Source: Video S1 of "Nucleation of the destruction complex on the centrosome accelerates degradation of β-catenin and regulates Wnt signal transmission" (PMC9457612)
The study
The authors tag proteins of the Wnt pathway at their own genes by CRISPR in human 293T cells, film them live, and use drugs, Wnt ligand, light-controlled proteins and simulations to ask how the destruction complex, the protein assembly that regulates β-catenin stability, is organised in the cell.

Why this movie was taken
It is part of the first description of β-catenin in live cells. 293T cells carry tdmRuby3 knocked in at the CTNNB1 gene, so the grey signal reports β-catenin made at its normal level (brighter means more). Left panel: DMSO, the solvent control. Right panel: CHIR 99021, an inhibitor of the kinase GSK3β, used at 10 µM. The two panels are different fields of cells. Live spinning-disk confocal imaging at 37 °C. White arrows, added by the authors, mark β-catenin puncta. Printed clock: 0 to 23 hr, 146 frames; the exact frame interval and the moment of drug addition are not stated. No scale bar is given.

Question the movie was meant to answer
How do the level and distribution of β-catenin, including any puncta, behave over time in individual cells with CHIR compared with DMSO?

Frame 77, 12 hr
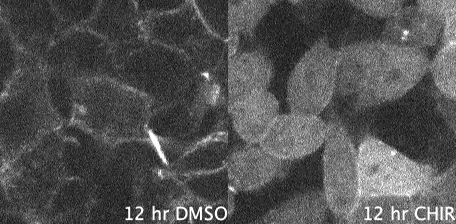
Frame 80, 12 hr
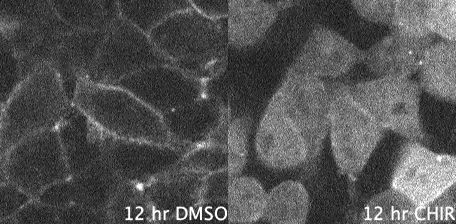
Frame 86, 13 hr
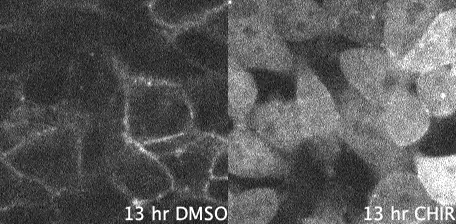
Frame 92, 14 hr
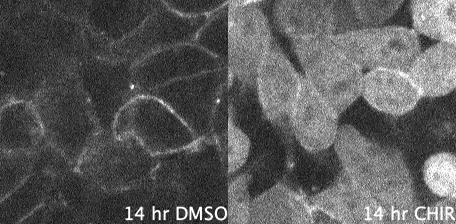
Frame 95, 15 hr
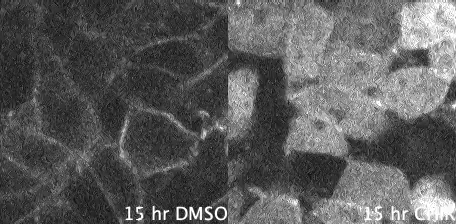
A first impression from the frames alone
Visible puncta and low diffuse β-catenin occur together in single CHIR cells. Seen: the clearest compact, non-junctional puncta repeatedly lie in cells below the typical diffuse level, while most well-filled cells of ordinary brightness lack bodies this strong. Established: the destruction complex lowers soluble β-catenin through GSK3β. Inference: cells that keep assembled complexes may resist the inhibitor, or cells with more soluble protein may dissolve or saturate the complexes. Weaker tagged expression or better contrast in dim cells could also contribute. The authors' legend already reads this as resistance, so the novelty lies in its cause.

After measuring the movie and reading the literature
Drug-treated cells with β-catenin dots stay dimmer
In one field of cells given a GSK3 inhibitor, the few cells that still show bright β-catenin dots contain less β-catenin spread through the cell than most neighbours, a pattern the authors already measured and reported.

In 293T cells whose own β-catenin is fluorescently tagged, blocking GSK3β with CHIR should stop β-catenin destruction and let the protein fill the cell. The first reader noticed that cells with the clearest bright dots stay below the usual fill.

Counted by cell, that is what the film shows. Across six sampled frames, dotted cells were dimmer than the median dot-free cell in 9 of 9 readings and dimmer than every sampled dot-free cell in 7 of 9. This is few cells: 2 late and at most 4 early, in one field, with discs placed by hand and not blind. Spot statistics agree late, with a median local-brightness percentile of 0.28 before any arrow is drawn and 0.35 through frame 146. They do not agree early: in frames 63-90 all spots together, junctions included, sit at average levels.

Could bright cells hide their dots? Planted dots of amplitude 100 were recovered in 96-100% of places up to local grey 210, and almost never above it, where the display clips; weaker dots were found only 50-70% of the time. So strong dots are rare in moderately bright cells, while weak dots and the brightest cells stay untestable. DMSO shows no inverse relation with the same detector. Video S3 agrees by eye; the automated test on Video S2 did not, though junctions dominate it.

None of this is new. The Video S1 legend says cells with puncta resist accumulation, Fig. S1B plots it for CHIR, and Fig. 1 for Wnt-3a and light-activated LRP6. The text answers the background concern for LRP6.

The cause is untested here and the authors call the mechanism unclear. Retained complexes may protect the cell, soluble β-catenin may swamp them, or those cells may feel less drug. Light-clustered GSK3 blunts the CHIR response, which favours a causal role for assembled complexes, but the film has no Axin, APC or kinase readout. I lean to a real link (about 60%), direction inferred.

One loose end, from a single cell: the arrowed lower cell carries four to seven scattered strong dots in clean frames, while the paper describes one or two centrosomal puncta and none elsewhere at endogenous levels, with many only at high Axin1. Raised Axin could explain it; fission (Fig. 1M) or vesicles are more ordinary. An Axin tag and a centrosome marker in CHIR cells would decide.

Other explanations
1) Reverse direction: high soluble β-catenin swamps or dissolves the dots, about 20%. For: dots fade as cells fill in sm03. Against: the paper says dissolution nearly always precedes accumulation, but for Opto-LRP6; I did not time it under CHIR.
2) Dots hidden by background, about 10% as main cause. Against: strong planted dots recovered up to level 210. For: weak dots (50-70% found) and clipped cells remain untestable.
3) Less drug effect or lower tag expression in those cells, about 10%. Low tag alone should also give dim dots, yet these are bright (inference); unequal drug effect would give both features without the dots causing either. Untested.
4) Arrows or editing: rejected as main cause, since the relation is present in arrow-free frames 71-116 and frame differences show no duplicates or splice. Focus and cell thickness were not measured; a flat or out-of-focus cell could look dimmer. Grey levels are display-scaled.

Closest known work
Nearest: PMC9457612 (source, opened): same cells, drug and observation, quantified; nothing of the finding is left as new except the unresolved cause. PMC5912785 (opened, passages): fly embryo Axin:APC2 puncta diminish and cytoplasmic Axin rises where Wg acts, in parallel with less destruction; differs in organism, tagged protein and stimulus. PMC5249069 (opened, passages): tankyrase inhibitors induce AXIN degradasomes that promote β-catenin degradation; different drug and cells. PMC10652037 (opened, passages): CK1 phosphorylation of axin in condensates; does not address CHIR-resistant cells. Abstract only: PMC7562749 (APC region promotes Axin puncta and β-catenin degradation), PMC13734679 (AXIN puncta under tankyrase inhibition can impede β-catenin turnover, so puncta need not mean active complexes). PMC9565305 (commentary) not available.

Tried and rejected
Loose spot detection (226 late hits with arrow fragments and junctions) replaced by a tighter filter checked by overlay, which still keeps some arrow fragments. Treating detections as independent rejected; cells counted instead. sm02 automated test went against the reading but is dominated by junctions. Dot counts in frames 123 and 143-145 rejected (arrow or neighbour counted). A fall of diffuse β-catenin in the lower cell is not claimed: the readings go up and down and spreading or overlap could cause it. Missing and not possible here: blind segmentation of all cells with tracking, timing of dissolution under CHIR, marker colocalisation.

